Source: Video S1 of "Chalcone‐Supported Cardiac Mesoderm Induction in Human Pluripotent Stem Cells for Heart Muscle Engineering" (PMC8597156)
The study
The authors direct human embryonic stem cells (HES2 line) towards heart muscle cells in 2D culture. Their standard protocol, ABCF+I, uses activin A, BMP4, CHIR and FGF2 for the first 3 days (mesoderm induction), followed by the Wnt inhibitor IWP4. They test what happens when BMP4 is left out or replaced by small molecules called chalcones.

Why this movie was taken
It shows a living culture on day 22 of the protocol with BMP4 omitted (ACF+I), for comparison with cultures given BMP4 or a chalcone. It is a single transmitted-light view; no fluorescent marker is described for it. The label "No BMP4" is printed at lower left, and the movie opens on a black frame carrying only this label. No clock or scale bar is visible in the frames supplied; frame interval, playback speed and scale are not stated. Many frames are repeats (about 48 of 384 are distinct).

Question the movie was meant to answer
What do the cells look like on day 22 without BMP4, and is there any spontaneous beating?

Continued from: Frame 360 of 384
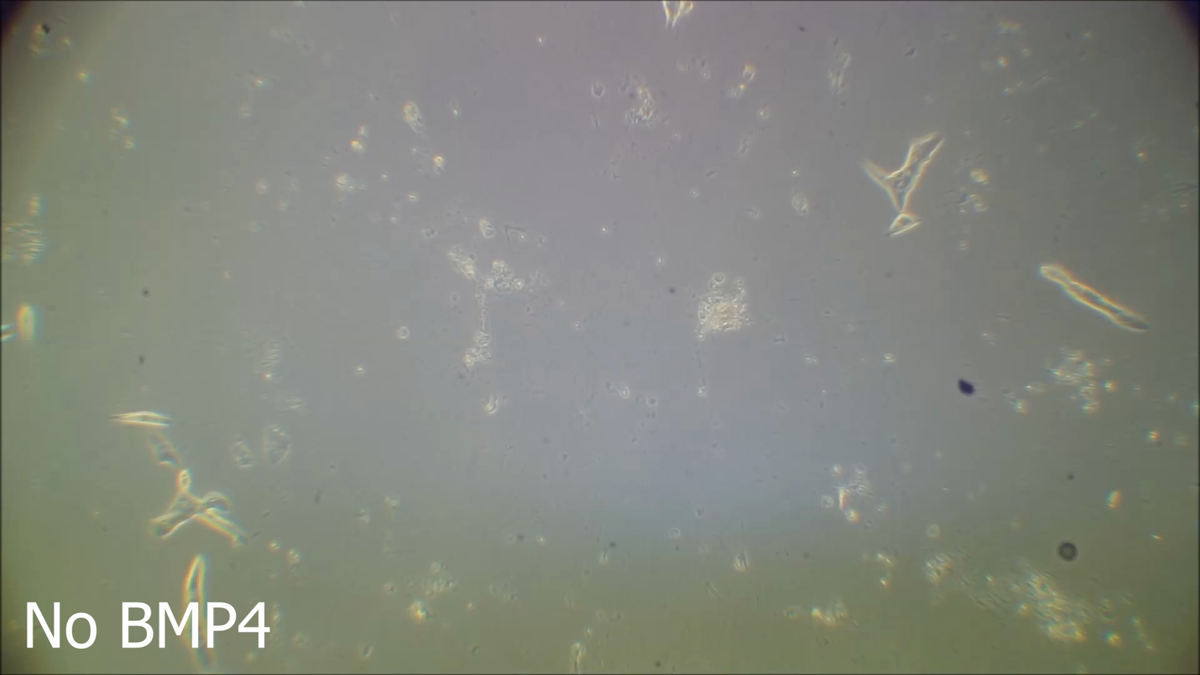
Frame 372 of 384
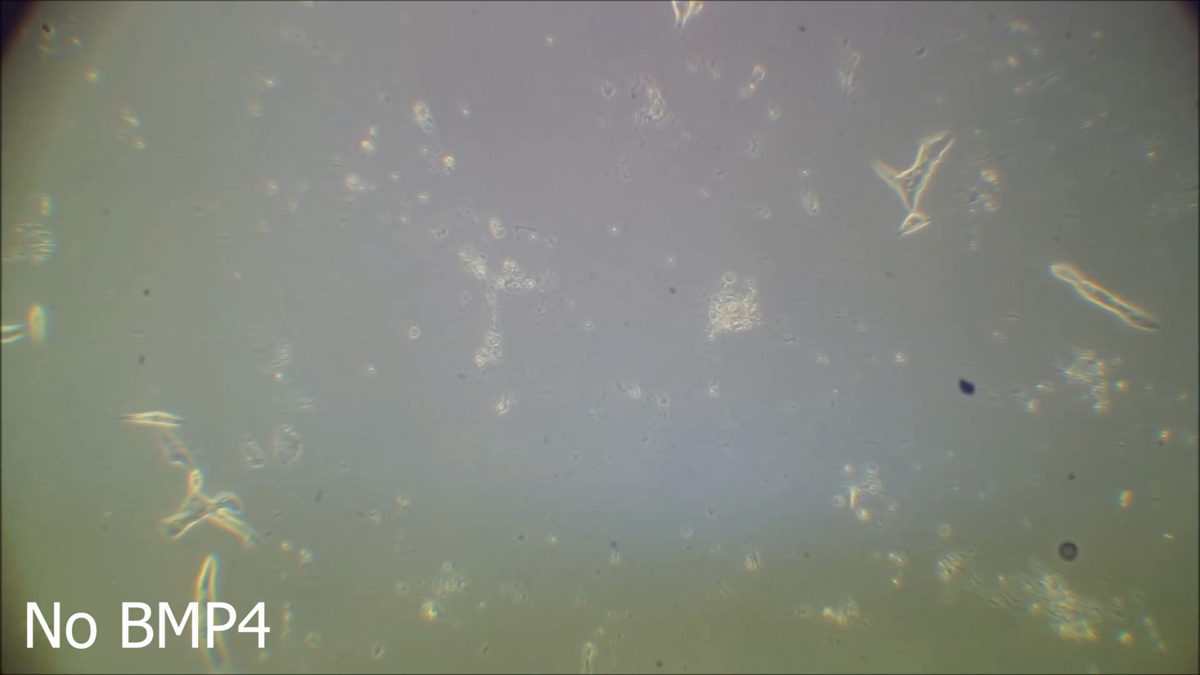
The surviving cells still do not contract; the dish carries them sideways. The shared glide grows faster toward the end and covers about a tenth of the long spindle-shaped cell's length, mostly undoing the sideways part of the earlier jolt. The spindle-shaped and branched cells, the mid-field clump and the debris all move the same way by nearly the same amount, while the specks in the optics stay nearly fixed. A beat would bring cell ends together and then release them, and crawling would change the spacing between cells; neither occurs. Because the dish had come to rest after the jolt, this is a new movement, probably from handling of the dish or stage, and not cell activity.

The pale, granular oval bodies beside the lower branched group travel with it and keep their outlines. They may be thinly spread cells or flattened remnants of dead ones, and transmitted light cannot separate these. Their adherence suggests that some material stayed bound to the substrate after the heavy cell loss, but nothing here indicates working heart muscle.

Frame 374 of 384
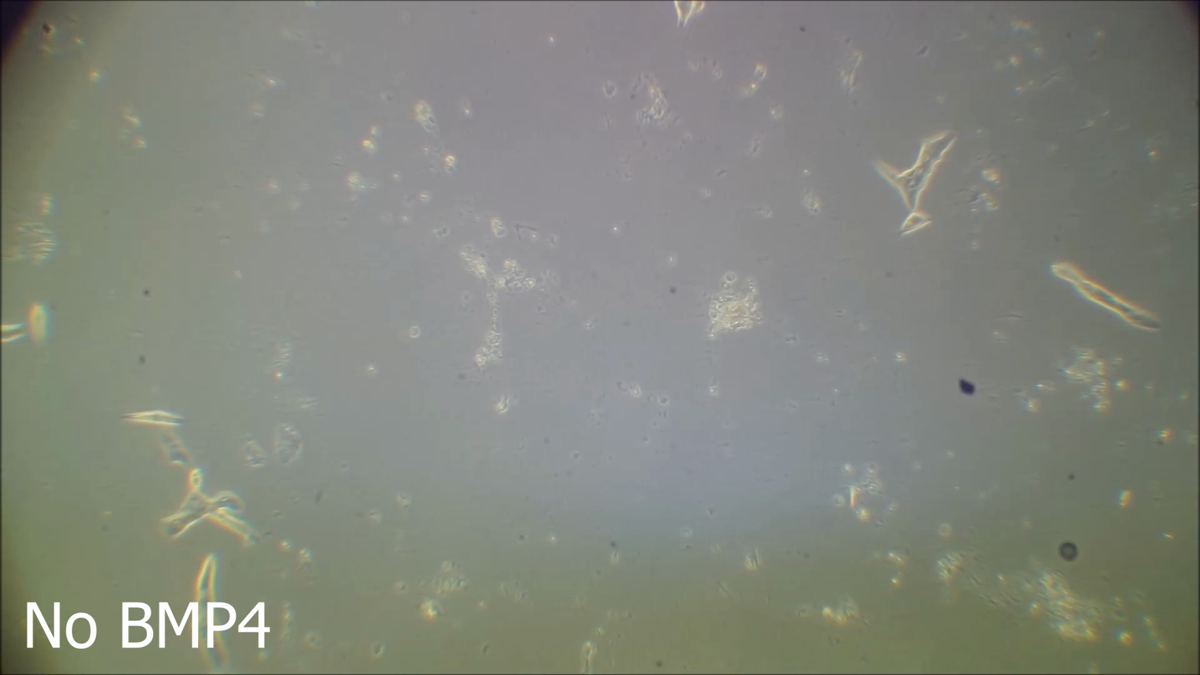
The surviving cells still show no contraction, and the culture is almost unchanged. Cells and debris share at most a slight further sideways shift, barely above flicker, while the specks in the optics stay put, so this is probably the last of the dish's movement and not cell activity.

The branched cell and the smaller cell touching its foot are a useful pair. If either were a cardiomyocyte firing now, its shortening should pull on that contact and change the gap or angle between them, yet both keep their shape and position relative to each other. The long spindle-shaped cell nearby also keeps its length. This interval is too brief to exclude a rare beat, so it adds little beyond agreeing with the earlier stillness: a few spread, probably non-muscle survivors and no sign of working heart muscle in this field.

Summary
In this system, activin A, CHIR and FGF2 push human embryonic stem cells toward mesoderm, and IWP4 then lowers Wnt signalling. BMP4, through SMAD1/5/8, normally helps make that mesoderm cardiac. Successful cardiomyocytes depolarise spontaneously, release calcium and shorten rhythmically. Times here are frame numbers only.

Frames 1–23 are a black title. From frame 24, this day-22 culture without BMP4 shows mostly bare substrate, a few spindle-shaped or branched spread cells, and granular clumps that are probably remnants of dead cells. Through frame 314, no cell shortens, crawls, divides or detaches; the whole specimen only drifts together very slightly. Around frames 325–328 the dish is jolted: cells and debris blur, shift and turn slightly together while specks in the optics stay nearly fixed. The specimen rests from about frame 335 to 359, and then glides back sideways as a whole (frames 360–374), with cell shapes and spacing preserved. The survivors thus remain attached and are moved passively. Most cell loss must have preceded filming, but its cause is not visible.

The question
Without BMP4, this field holds sparse, spread cells and abundant granular debris, with no dense tissue (frames 140, 314 and 374). I saw no spontaneous beating. Cell lengths stay within about 2% from frame 30 to 323 with no cycle of shortening and recovery, and the only clear movement, around frames 325–374, is shared by the whole specimen.

The paper's companion movies give the comparison. The culture given BMP4 is a dense network that contracts about every 59 frames, and almost every part of the field moves with it. If playback speed is the same, the still stretch here spans about five such beats. The cultures given chalcone compounds 1 and 5a also hold dense tissue.

The movie answers the appearance question clearly for this field, and makes regular, obvious beating very unlikely. Rare twitches, or ones too weak to survive video compression, remain possible, because the true time base is unknown. One field per condition cannot represent the dish, prove that cardiomyocytes are absent, or show that omitting BMP4 caused the loss; replicate cultures and markers would be needed. In other work, CHIR followed by a Wnt inhibitor gave many cardiac cells with no BMP4 added (PMC4264033), so the need for added BMP4 probably depends on the protocol.

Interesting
First, a few cells survive, well spread, where most appear lost. They may be stromal or mesenchymal cells that need less BMP signalling; their identity is a low-confidence guess. Staining for vimentin, PDGFRα, troponin T and OCT4, with a viability dye, would test it.

Second, survivors occur partly in small touching groups, such as the branched cell and the cell at its foot. They could be sister cells from late division or chance neighbours; confidence is low. Sparse lineage labelling, EdU and time-lapse from day 3 would separate these.

Third, granular clumps, including two joined by a thin strand, keep their arrangement through the jolt. I am fairly confident that they adhere, but less so that they are remnants of cells that died in place, perhaps from a torn sheet or former process. Annexin V, cleaved caspase-3 and matrix staining, with daily imaging, could distinguish death in place from sheet detachment and show when loss began.

